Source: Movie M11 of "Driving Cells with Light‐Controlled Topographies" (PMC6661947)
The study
The authors make arrays of light-responsive azopolymer micropillars (4 × 4 µm cross-section, 1.3 µm high) on glass-bottom dishes. Polarised laser light can elongate the pillars in a chosen direction. They test how cancer cells and epithelial colonies respond to the substrate topography.

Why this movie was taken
It is the undeformed-substrate case, the comparison for colonies on laser-deformed pillars. MDCK (canine kidney epithelial) cells carry LifeAct-Ruby (red, polymerised actin) and H2B-GFP (green, nuclei), delivered by lentivirus. The regular grid of small red dots is the pillar array (pillars are autofluorescent in red). Single panel, fluorescence time-lapse. The printed clock runs from 0.00 to 63.75 h over 256 frames, which works out to about 15 min per frame. Scale bar 100 µm.

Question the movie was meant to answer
How do MDCK cells and colonies behave on the undeformed pillar array over time, in attachment, division, movement and colony shape, and is there any directional preference?

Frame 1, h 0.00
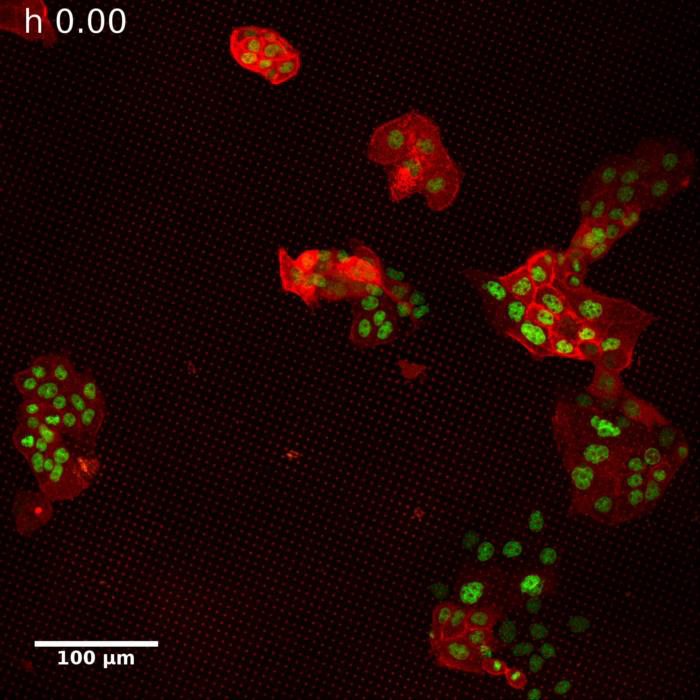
MDCK cells are kidney epithelial cells that grip the substrate through integrin adhesions, hold one another through E-cadherin junctions coupled to actin, and grow as cohesive islands. At a free edge, actin polymerisation pushes out lamellipodia, while actomyosin along the border and junctions pulls the island together; the balance, plus division, sets colony shape and movement. Here the adhesions form on undeformed pillars, a regular lattice with no elongated feature to favour one direction, so any persistent alignment would have to come from the lattice itself or from the cells.

The cells are already attached and multicellular, in separate islands of a few to about two dozen nuclei with much bare array between them. The small uppermost island is compact, with strong LifeAct at its rim and junctions, which suggests a contractile, tightly coupled state. Islands on the other side of the field are more spread, with pointed corners and narrow cell bridges, probably where neighbouring groups have met or are being stretched. Their long axes share no obvious direction. LifeAct varies greatly between cells, and some nuclei have almost no visible actin around them; this probably reflects uneven lentiviral expression, so the nuclei are the safer guide to colony extent. Movement and division cannot be judged from one frame.

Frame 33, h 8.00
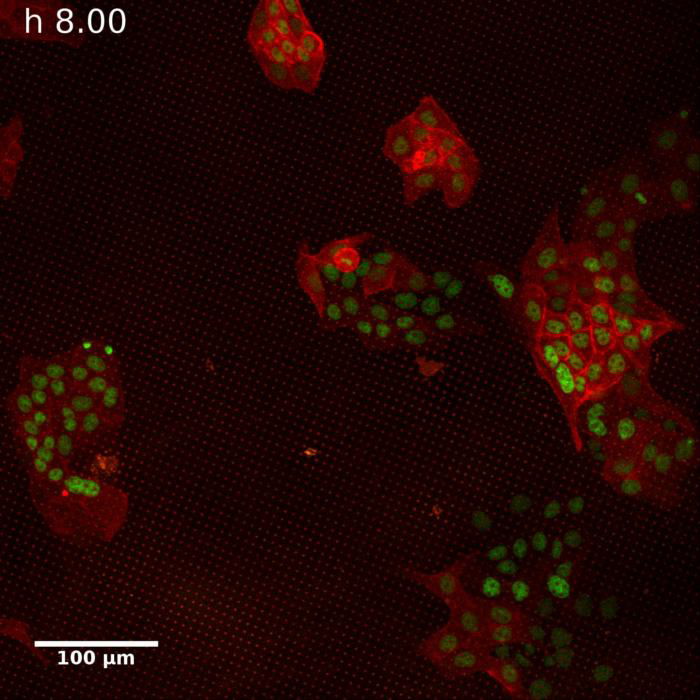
The islands are growing by division while their borders switch between contraction and spreading. The clearest case is the four-cell island below the uppermost one: it holds four nuclei until 4 h, is pulled into a tight, LifeAct-bright cluster with condensed mitotic chromatin at 5.25 h, and by 6.75 h has respread with about twice as many nuclei. Mitotic rounding, which weakens adhesion and stiffens the actomyosin cortex, probably contributes to the retraction; near-synchrony suggests recent common ancestry. In the central island, a round cell with a bright cortical ring now appears mitotic.

The narrow bridge between the two right-hand colonies has become a broad junction as they converged, favouring merger over separation. The uppermost island has loosened and spread. On the left colony's upper edge, small condensed nuclei persist for hours, more like dying cells than mitosis.

Pointed corners and lamellae extend in different directions, with no shared axis; the rightward shift common to cells and debris is field drift.

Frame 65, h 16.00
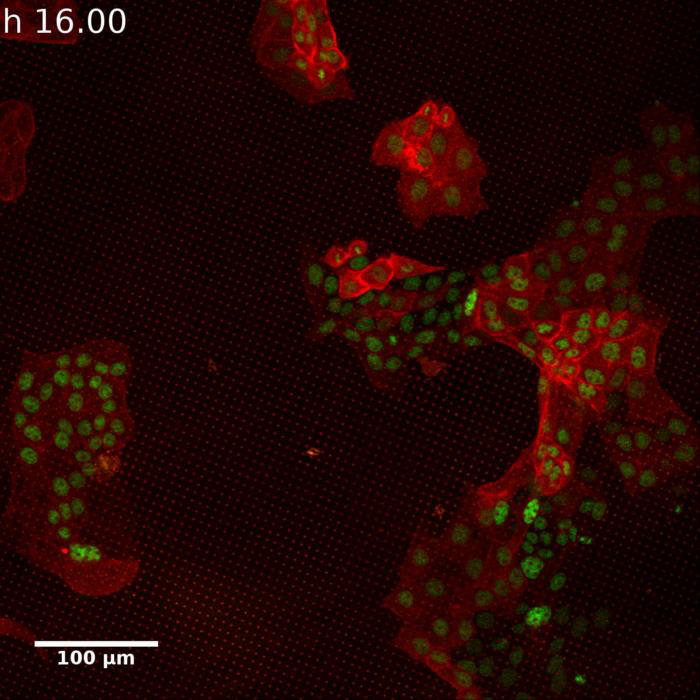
The colonies are now joining into one sheet, through cell migration at their edges and a burst of division. The central island meets the large right-hand colony by about 13 h. Meanwhile LifeAct-bright cells from that colony send out a protrusion, clear by about 10.25-10.75 h, that reaches the lower colony by about 12 h, and its elongated nuclei line the resulting strand. The concave edge between the two bridges stays smooth and actin-rich, as expected of a border under tension, possibly with a contractile cable.

Paired chromatin plates mark divisions, in the central island at 9.25 h and the left colony at 10.75 h. By 16 h, rounded, actin-ringed pairs in two islands look like newly separating sisters.

At the left colony's lower end, two bright nuclei advance together by roughly 45-50 µm behind a broad lamella, with followers strung out behind them, resembling a leader front. They overlap as one lobed mass at times but sit clearly apart at 12.75-14.25 h, with no LifeAct border between them, so this is a binucleate cell or two close cells rather than one polyploid nucleus. These movements run in different directions, so the lattice imposes no evident common axis.

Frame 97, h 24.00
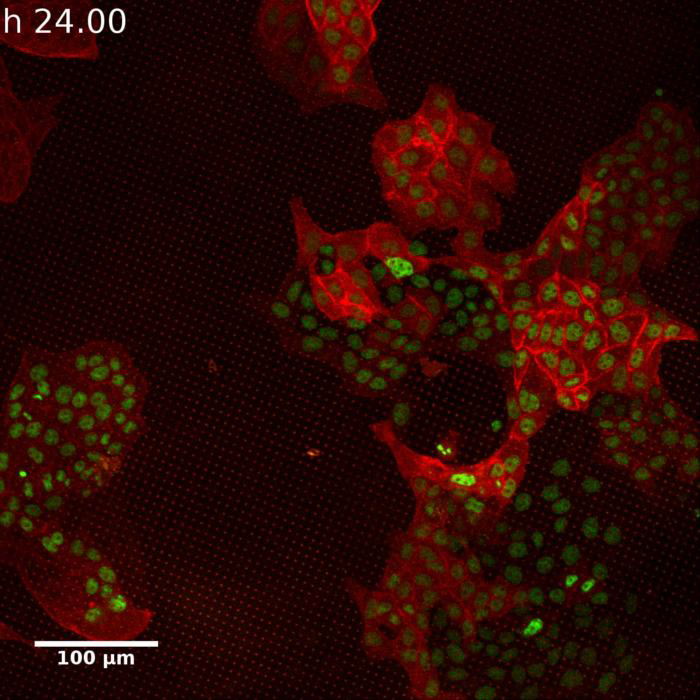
The sheet is closing in on the bay between the central, right-hand and lower colonies, by migration from several sides. The LifeAct-bright strand retracts toward the right-hand colony by 18.75 h, then re-extends, so the bridge is dynamic rather than fixed. By 24 h its cells line a smooth, actin-rich concave edge, again suggesting tension, and a protrusion from its lower end nears a cell that has crept out from the central island. Beside this edge, condensed chromatin at 21.25 h breaks into round fragments by 22.75 h, which fits apoptosis.

The former four-cell island reaches the main sheet through a protruding cell at about 22.75 h. Single cells also cross between groups: one with a bright nucleus leaves the right-hand colony at about 22.25 h and is nearly 60 µm inside the central island's LifeAct-dim patch by 24 h, about 33 µm/h. Division continues: a chromatin plate in the central island at 22.75 h is two small nuclei by 24 h.

The left colony's leading lamella gains roughly 35 µm, and several smaller nuclei gather close behind its two bright ones, so followers keep up with the front. Protrusions still share no axis.

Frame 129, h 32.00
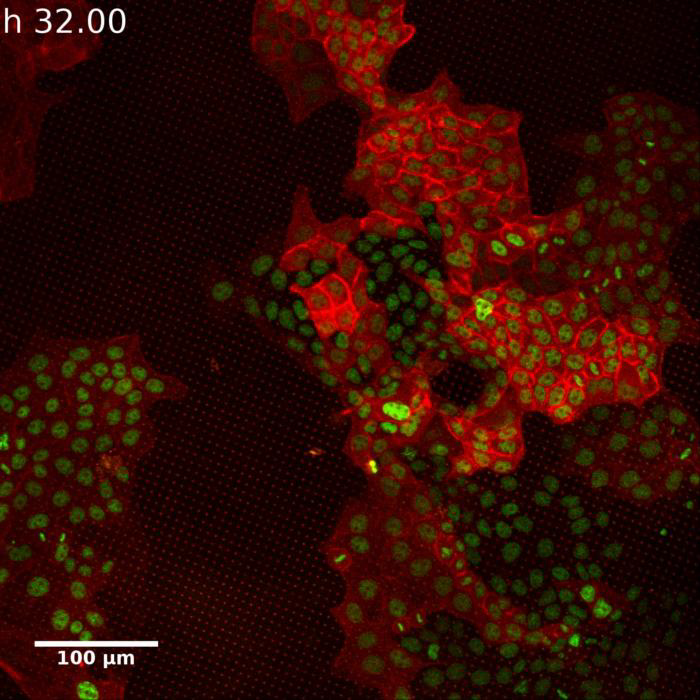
The bay has become an enclosed hole and is now closing from all sides. The cell creeping down from the central island meets the strand's end at about 24.75 h, and LifeAct-bright tissue seals the open side by about 25.5-26 h. The hole shrinks to roughly 75 by 55 µm by 27 h, widens to about 90 by 60 µm near 28.5 h as the bright arch along its lower side breaks and recoils, then narrows to about 45 by 40 µm by 32 h. It narrows along both lattice directions, so the pillars set no obvious closure axis. Crawling, crowding by division and contractile actin could all contribute; the patchy LifeAct rim cannot separate a purse-string from uneven expression. The strand's bright cells bunch into a compact cluster.

Division feeds this expansion. At the central island's upper edge, a pointed protrusion gives way to rounded, actin-ringed mitotic cells at 26.75 h, and a new protrusion extends there by 28 h. The former four-cell island roughly doubles its nuclei and touches the uppermost island from about 28 h, with nuclei bridging them by about 29.75 h. The bright-nucleus cell turns back at about 25 h and re-enters the right-hand colony by about 32 h.

Condensed chromatin at the sheet's outer edge persists from about 28.75 to 32 h, suggesting a dying cell. The left colony's leading cells head out of the field.

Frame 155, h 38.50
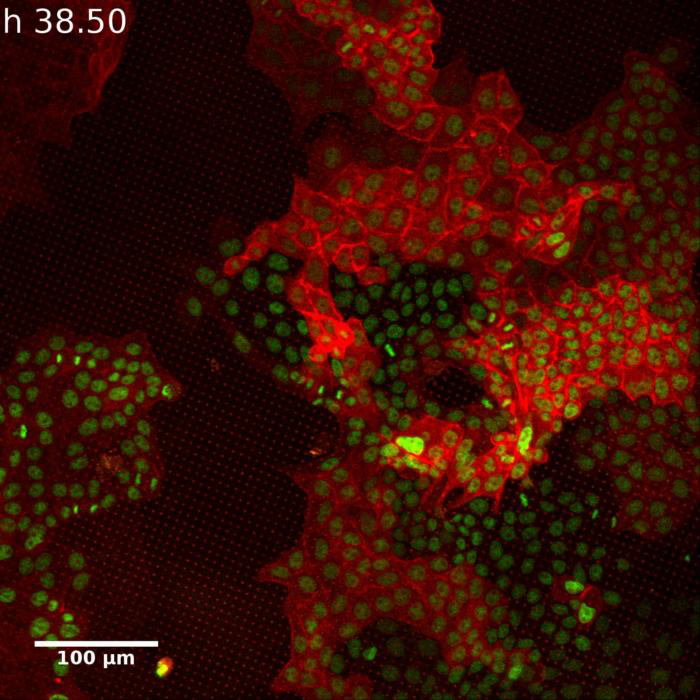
The cells now flow through the merged sheet rather than simply filling its hole. Closure has stalled: the hole widens to nearly 60 µm around 34-35 h, then narrows to about 50 by 35 µm, so inward crawling is being offset, probably by tension from surrounding tissue. A cell with a bright, lobed nucleus travels roughly 110 µm from the right-hand colony down the hole's flank, about 17 µm/h, within a stream of LifeAct-bright neighbours. These join the former strand cluster, which elongates beneath the hole; the path follows the hole's curve rather than a lattice axis.

The formerly compact upper island spreads and fills the notch above the central island, relaxing crowding as its cells flatten.

Division comes in local bursts, including several condensed plates in the LifeAct-dim patch at 37.5 h, consistent with shared cell-cycle timing among relatives. The condensed body at the outer edge detaches by 33 h and later drifts away, supporting loss of a dying cell.

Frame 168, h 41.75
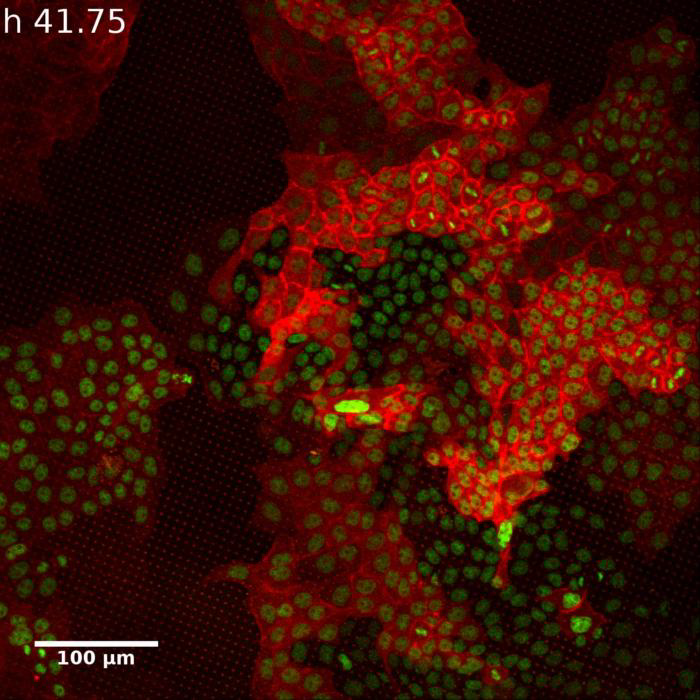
The hole finally closes. It shrinks gradually to roughly 30 by 20 µm by 41.25 h, then no clear gap remains by 41.75 h. LifeAct-dim cells cover most of the space and no continuous actin ring appears, so crawling and spreading probably dominate, although weak reporter expression could hide a cable. Just before, the LifeAct-bright patch beneath the hole splits by about 40 h and dim cells occupy the gap; release of tension there may have helped, but this is a guess.

The two halves move differently: one elongates sideways, while the stream with the lobed-nucleus cell pushes into the lower colony. That cell covers about 75 µm by 40.75 h, then stalls behind a thin protrusion, so neighbours still rearrange inside the merged sheet without a common axis.

At 41.75 h many metaphase and separating chromatin plates appear in the upper central patch, another local mitotic burst. The sheet's outer edge advances roughly 40 µm toward the left colony, whose tip holds fragmented, probably apoptotic chromatin.

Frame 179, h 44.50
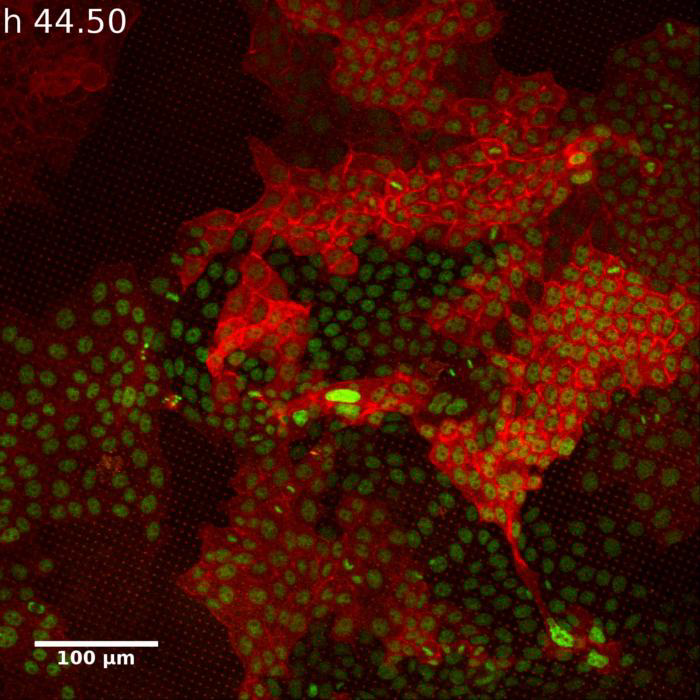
The sheet is merging with the left colony while one of its cells pulls a tether of tissue through its neighbours. LifeAct-dim cells from the merged sheet meet the left colony's upper side by about 42.75 h and the contact broadens by 44 h, leaving an open gap below them; the apoptotic fragments lie at this contact.

The lobed-nucleus cell's stall was only a pause. It creeps at roughly 20 µm/h until 43 h, then about doubles its speed, ending some 90 µm away beside two cells with similarly bright nuclei. A thin, LifeAct-rich strand still links it to its colony, probably a stretched rear or junction-coupled followers under tension. Its path bends oblique to the pillar rows, so local cell interactions guide it better than the lattice does.

The upper central patch completes its mitotic burst: plates separate around 43 h and most nuclei return to interphase by 44 h as the patch lengthens. The lower colony's free edge advances about 50 µm behind broad lamellae. The closed hole stays sealed.

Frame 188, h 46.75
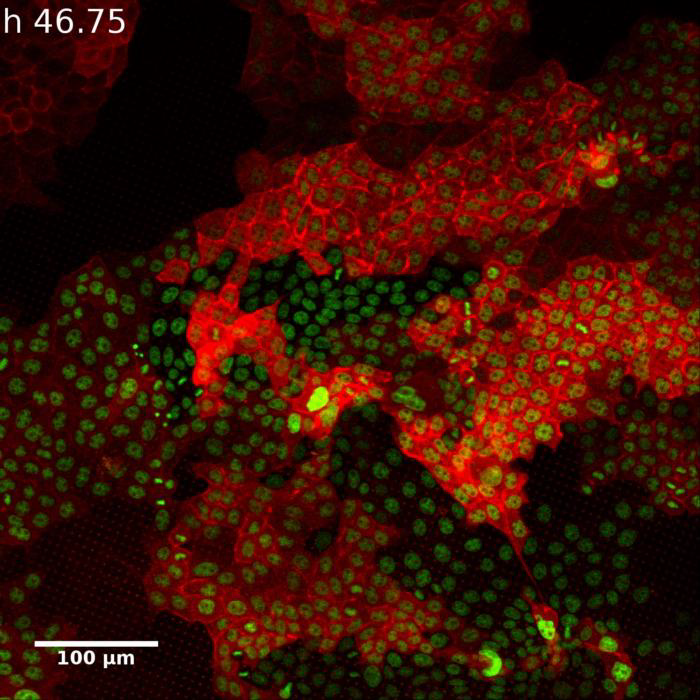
The lobed-nucleus cell stops migrating outward and its tether yields. It slips roughly 15-20 µm back until about 46 h, then stays nearly still, while its two bright-nucleus companions move away on the other side. The LifeAct-rich strand thins from a cell-sized process to a fine, faint thread, which fits a stretched junction or retracting rear. The partial recoil suggests that the thread still carried tension, although neighbours could have pushed the cell.

Elsewhere the two LifeAct-bright halves that split near 40 h draw back together, with only a narrow, dim neck between them at 46.75 h, so that separation is reversing. The half with the brightest nucleus also meets the left LifeAct-bright cluster by about 46 h; it shortens, and the nucleus changes from elongated to compact, as expected if stretching of that cell relaxed.

The lower colony advances about 25 µm toward the left colony, reducing the upper part of the gap between them to a small pocket. Condensed plates and paired chromatin appear in the right-hand colony and the upper right of the sheet, showing that division continues after merger. These movements still share no lattice axis.

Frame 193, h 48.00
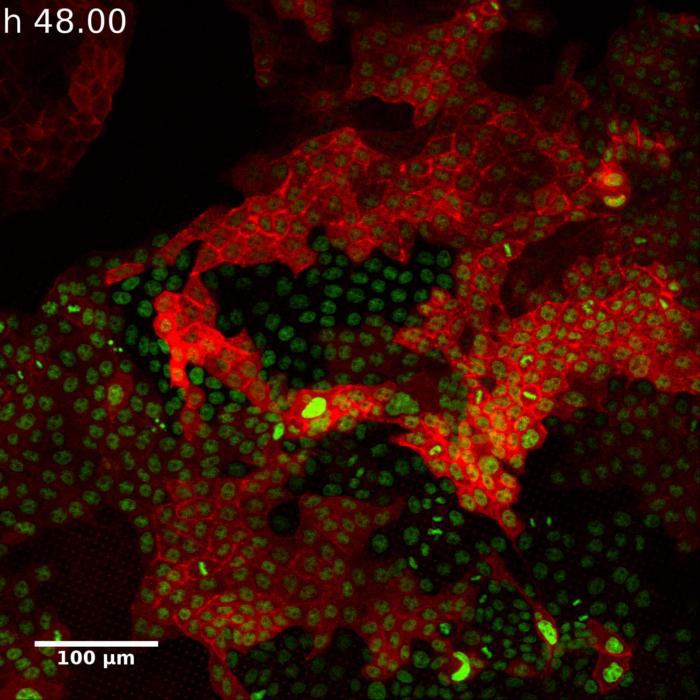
The merged epithelium is being stretched as neighbouring regions flow at different speeds. The LifeAct-bright left cluster moves about 30 µm toward the left colony, and the edge of the sheet above it slides the same way, while the brightest-nucleus cell hardly moves. Between them, nuclei of the LifeAct-dim patch spread apart, so those cells are probably flattening under tension. A nearly nucleus-free area appears beside the cluster, either very thin cytoplasm or a new gap; low LifeAct cannot tell which.

The bright cells beneath straighten from an arch into a band that nearly rejoins the right-hand colony. The pocket between the left and lower colonies closes, leaving the larger gap below.

Division passes through local groups: plates separate in the lower colony around 47-47.25 h, then many condense in the dim cells below the right-hand colony by 48 h.

The lobed-nucleus cell re-elongates, sending a broader process back beside its thread, so it is still polarised rather than passively recoiling. Again, no lattice axis is evident.

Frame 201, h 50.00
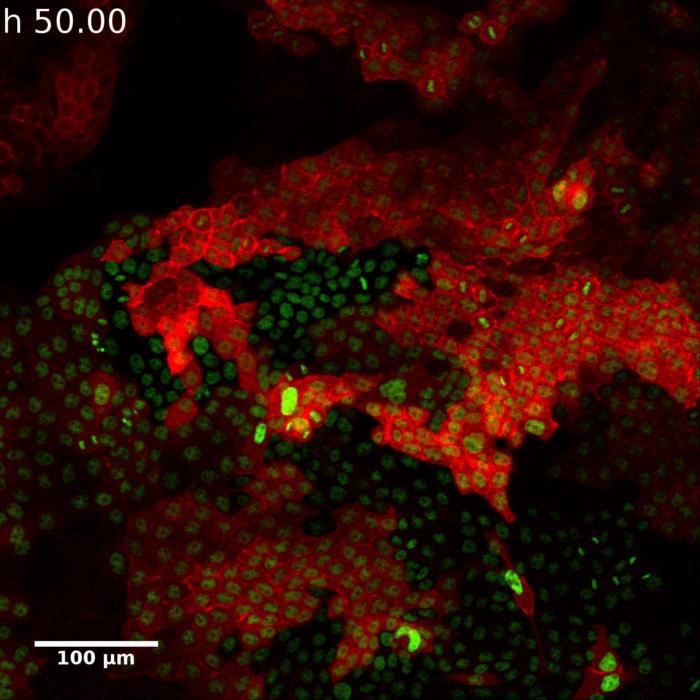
The stretched epithelium relaxes as its cells crowd back together. Nuclei of the LifeAct-dim patch pack closely and nearly fill the sparse area beside the left cluster by 50 h, so the earlier flattening was reversible. Local divisions help: plates appear in the right-hand colony by 48.25 h, in the dim patch from about 49 h, and in rounded cells of the upper island by 50 h. Meanwhile the right-hand colony closes the LifeAct-dim wedge separating it from the upper sheet.

In the left cluster, a round, dim area about 40 µm wide with a bright rim appears between 49.25 and 50 h. It could be a young dome, since MDCK layers elsewhere lift by pumping fluid beneath themselves, or simply thinly spread cells; one plane cannot decide.

The lobed-nucleus cell has reversed: it returns about 50 µm toward its colony, trailing a thin thread behind. Surrounding tissue moves partly the same way, so active crawling and passive transport probably combine. Again, no lattice axis is evident.

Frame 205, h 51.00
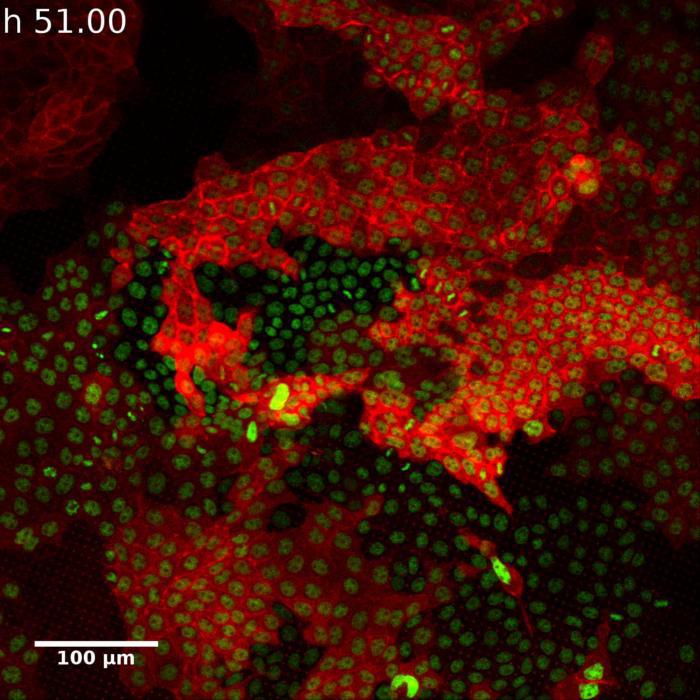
The left cluster is being drawn into a narrow column as neighbouring tissue shears past it. Its flank moves roughly 20 µm inward while the upper sheet's edge slides about the same distance the other way, and by 50.5 h the cluster's top has joined the upper sheet's LifeAct-bright cells. The round, dim area narrows steadily, then appears as a few elongated cells with clear junctions. Stretched, thinly spread cells now explain it better than a dome, although a small dome that drained is not excluded. Refocusing around 50.75 h sharpens nuclei and junctions across the field, so that apparent gain is not new expression.

Chromatin condenses in the dim patch at 50.25 h, and bright plates, some paired, follow at 50.5 h; fresh plates at 51 h continue the local burst. The group below the right-hand colony finishes dividing.

The lobed-nucleus cell drifts only about 12 µm, roughly with its surroundings, suggesting transport more than crawling. The lower colony moves in a different direction from the cluster, so no lattice axis emerges.

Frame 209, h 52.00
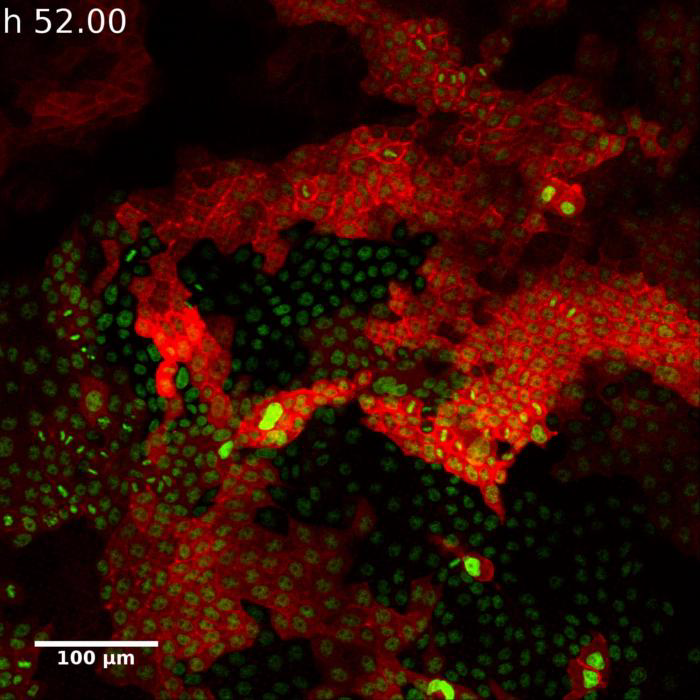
The left colony enters a local mitotic burst while the sheet keeps shearing. Scattered condensed chromatin becomes many plates and close pairs by 51.75-52 h, again suggesting shared cycle timing among relatives. At the end of the LifeAct-bright band, a plate at 51.5 h separates along the band's length by 51.75 h. This fits division oriented by stretch or cell elongation, as in other epithelia, but it is one event.

The left cluster shifts about 20 µm toward the left colony, its side arm folding into the column. Behind it, nuclei of the dim patch become sparse and faint again, so those cells are probably restretched, although some may have left focus.

The lobed-nucleus cell moves about 23 µm toward its colony, slowing after 51.5 h; its trailing thread is gone by 51.75 h and the cell becomes compact, as expected of rear retraction. A bright, curved-nucleus cell in the lower colony travels about 28 µm the opposite way, making a uniform tissue drift unlikely. No single lattice direction guides these movements.

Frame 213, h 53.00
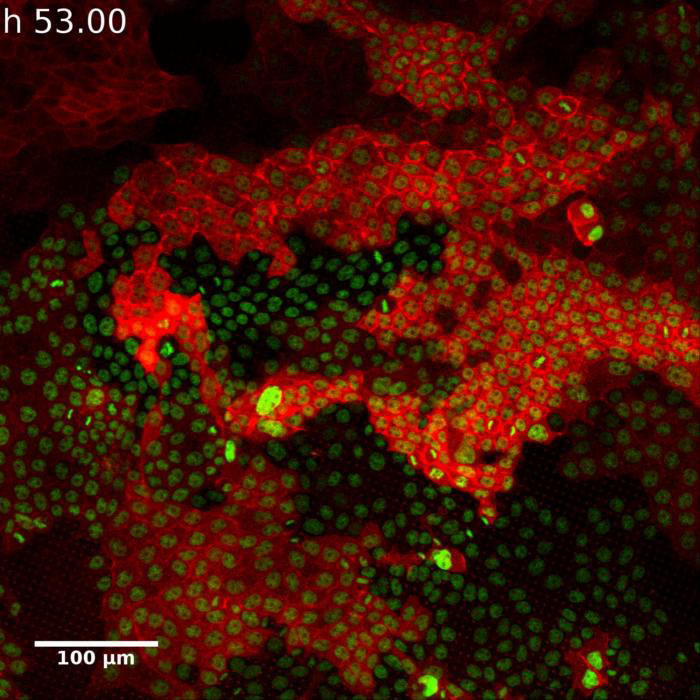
The left cluster is still hauled toward the left colony, and its connections now stretch. Its brightest part moves roughly 25 µm while the brightest-nucleus cell hardly shifts; the cluster's lower limbs thin into narrow processes, as expected of cells held by junctions at both ends. Nuclei fill the sparse dim-patch area behind it, suggesting crowding follows the stretch, although a focal shift toward the pillars may reveal some of them.

The left colony finishes its mitotic burst, with plates giving way to mostly interphase nuclei by 52.75 h. In the upper sheet, an actin-ringed metaphase cell separates its chromatin by 52.25 h; fresh plates arise in the dim patch by 53 h.

The lobed-nucleus cell repolarises, moving about 24 µm behind a lengthening process, so active crawling now seems likely. In the upper sheet, a rounded bright-nucleus pair shifts and turns repeatedly, perhaps loosely attached. The far upper-left colony advances, enclosing a rounded gap. Pillars reappear, but no common axis follows them.

